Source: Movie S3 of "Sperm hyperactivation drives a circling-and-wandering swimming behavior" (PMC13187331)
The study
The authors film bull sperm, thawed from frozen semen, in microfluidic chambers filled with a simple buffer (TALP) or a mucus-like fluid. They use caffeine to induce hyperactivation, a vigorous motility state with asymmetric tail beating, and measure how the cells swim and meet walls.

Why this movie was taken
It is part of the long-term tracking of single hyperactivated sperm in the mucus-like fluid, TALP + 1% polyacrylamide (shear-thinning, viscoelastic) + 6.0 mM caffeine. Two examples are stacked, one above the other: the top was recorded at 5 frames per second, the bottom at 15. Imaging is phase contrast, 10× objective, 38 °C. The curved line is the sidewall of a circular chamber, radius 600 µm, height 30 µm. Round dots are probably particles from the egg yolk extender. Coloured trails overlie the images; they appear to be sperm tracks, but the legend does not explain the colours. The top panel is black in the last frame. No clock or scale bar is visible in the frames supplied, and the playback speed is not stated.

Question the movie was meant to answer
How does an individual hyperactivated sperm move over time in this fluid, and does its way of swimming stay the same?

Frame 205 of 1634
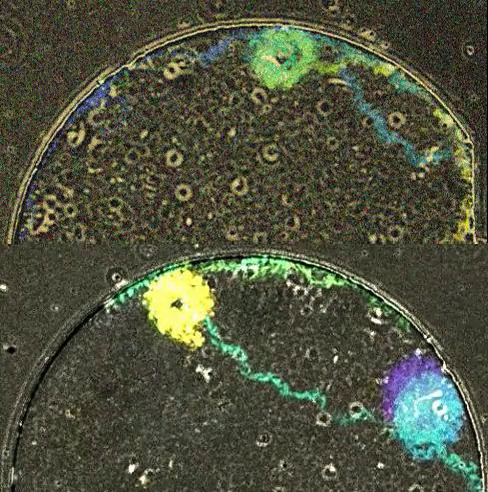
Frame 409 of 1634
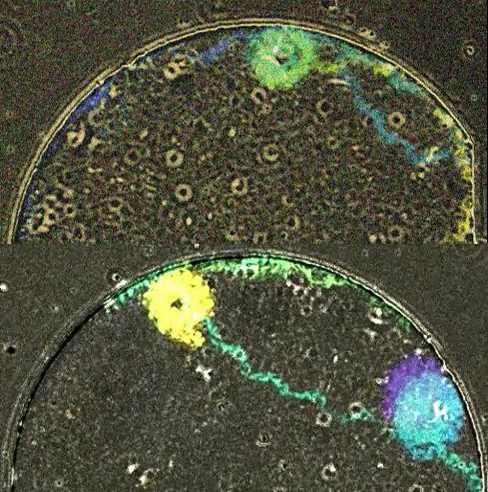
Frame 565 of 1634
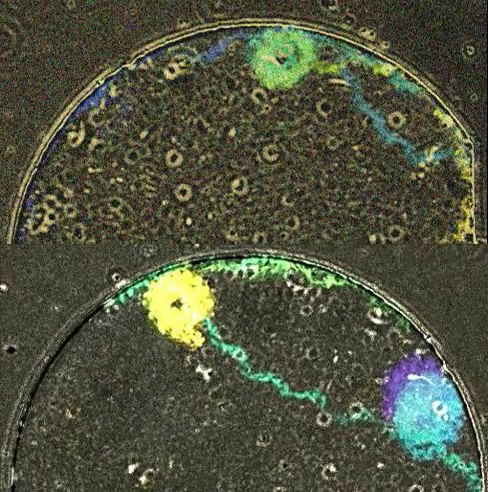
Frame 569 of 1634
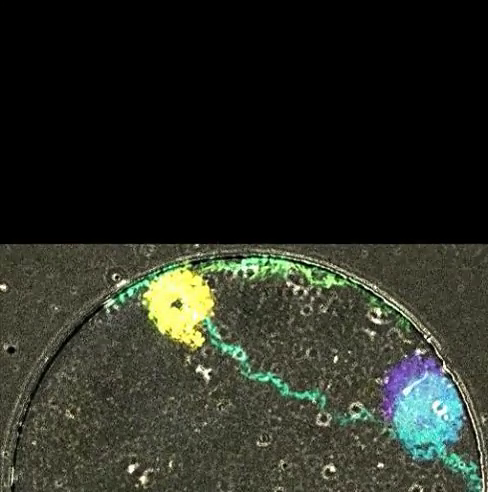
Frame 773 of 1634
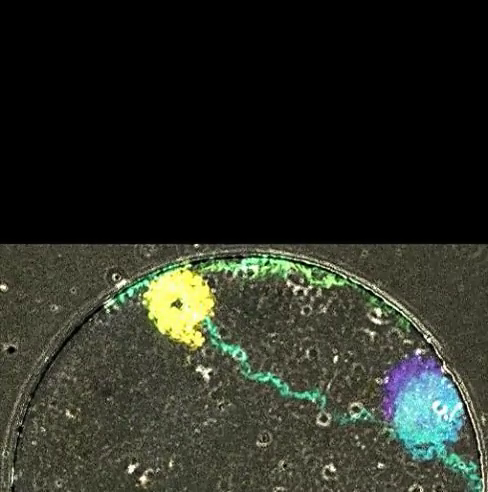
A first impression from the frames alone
Circling starts from counterclockwise wall-following, and cells leave circling clockwise. Seen: both witnessed starts of sustained circling (about 382 and about 1355) follow counterclockwise travel along the wall. Both departures (about 495 and 961) head clockwise along or beside the wall. All loops are counterclockwise. Inference: a cell going counterclockwise inside the chamber has the wall on its right, so a leftward bias peels it off into a loop. Going clockwise it has the wall on its left, so the same bias presses it against the wall and prevents a loop from closing. The wall and the cell's handedness together could then act as a direction-dependent gate between modes. There are only two starts and two departures. The slower-recorded cell also left the wall near frame 255 after clockwise travel, which does not fit simply.

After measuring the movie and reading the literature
Wall direction before circling is mostly geometry
In two sperm, both sustained circling starts followed counterclockwise wall travel and both exits headed clockwise, but left-handed loops touching the wall must do roughly this, and about half of the counterclockwise wall runs led to no loop, so control by the wall is not shown.

Two tests this claim needs could not be run: clockwise-circling cells as a mirror control, and starts of circling far from walls. Rolling, the suspected cause of switching, cannot be seen at this magnification and frame rate. Everything below concerns two cells in one movie.

The core events are real. Tracking the moving head and checking head and tail, I find 2 of 2 sustained circling bouts beginning after counterclockwise wall motion and 2 of 2 exits heading clockwise. Two brief loops of the upper cell make it 4 of 4 loop starts. But of about 8 counterclockwise wall runs, 4 gave no loop: one crossed the chamber, two reversed, one stalled. Both brief loops followed long clockwise travel and only a short turn-back, and the upper cell also left the wall near frame 262 after clockwise travel. In favour, 0 of 4 completed clockwise runs passed directly into a loop.

The causal reading does not hold. If a standing left bias peeled cells off the wall, it should be present before the loop. Net left turning was 0.94 to 3.1 radians per second during circling, but only 0.08 and 0.12 during counterclockwise wall travel, and +0.09 and -0.26 in two free crossings. The wandering segments of the lower cell are short, 1.8 to 2.6 seconds, and the wall could mask some bias, so this is strong rather than final. Both cells followed the wall counterclockwise for about 600 micrometres before circling. Once the bias appears, geometry does the rest: the wall-side arc of a left-handed loop runs counterclockwise round the chamber, and the interior-side arc, from which both cells left, runs clockwise. Chance agreement also remains possible.

The source paper links switching to suppression and resumption of rolling. Its Fig. S4 shows rotation near zero in wandering and circling of both signs among 18 cells. It reports sign-dependent trapping at pillars, but in the figures and supplements I opened it does not score sidewall direction at switches. Movie S2 was too fragmentary, with its counts leaning against a clockwise wall excess.

The nearest known work, opened at passages, is PMC8387022: non-rolling bovine circlers detach from a wall or press slowly along it depending on the sign of rotation. Related are PMC4354980 in mouse sperm and PMC13078776 in bacteria. What is left is a modest possibility: a cell that stops rolling while moving clockwise may be held on the wall until it turns back. Turn-backs without loops count against it, and it is untested here.

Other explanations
1. The wall and a standing left bias gate the switch (first reader): about 8%. For: 2 of 2 starts, 2 of 2 exits, 4 of 4 loop starts with brief loops. Against: turning test; 4 of about 8 CCW runs without a loop; CW departure near 262; a CCW start is partly tautological.
2. Weaker version, a contributing factor not exclusive with the best explanation (about 30%): a cell that stops rolling while CW is held on the wall until it turns back. For: 0 of 4 completed CW runs pass directly into a loop; both brief loops follow a turn-back; PMC8387022 describes sign-dependent wall holding. Against: turn-backs also occur without a loop (bottom about 1141 and 1261, top about 151); rolling state untested.
3. Chance (about 15%): agreement of 2 starts and 2 exits has probability 1/8 if each wall direction were a coin toss and either overall pattern counted. Not excluded.
4. Overlay artefact: unlikely (<3%); trails are static and directions come from the moving head and tail.

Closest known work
PMC8387022 (opened at passages), nearest: bovine sperm; rolling cells follow sidewalls stably, non-rolling circlers either detach (S3) or press slowly along the wall (S4) according to the sign and size of rotation, with rolling as flips between them. Left as new: only a possible count of wall direction at switches in caffeine-hyperactivated cells, which 2 cells cannot establish.
PMC4354980 (opened at passages): mouse sperm; non-rolling cells circle with sense set by head orientation; rolls change path abruptly. No wall-direction gate.
PMC13078776 (opened at passages): E. coli, chirality-dependent sidewall following and escape. Different organism.
PMC13187331 (source, opened in part): curvature sign and trapping at pillars.

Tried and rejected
Trail colours as direction evidence: static overlays, so the moving head was tracked. Movie S2 right as a population test: tracks too fragmented, leaning against the CW expectation. Fig. S3 as a direction test: no outline or time code. Fig. S4 as a direction test: gives rotation, not wall position. Rolling from head brightness in S3: not attempted, sampling far below the 9 Hz reported in plain TALP. Movie S6: opened but not analysed. Tests not runnable here: mirror-image CW circlers, and starts far from walls.

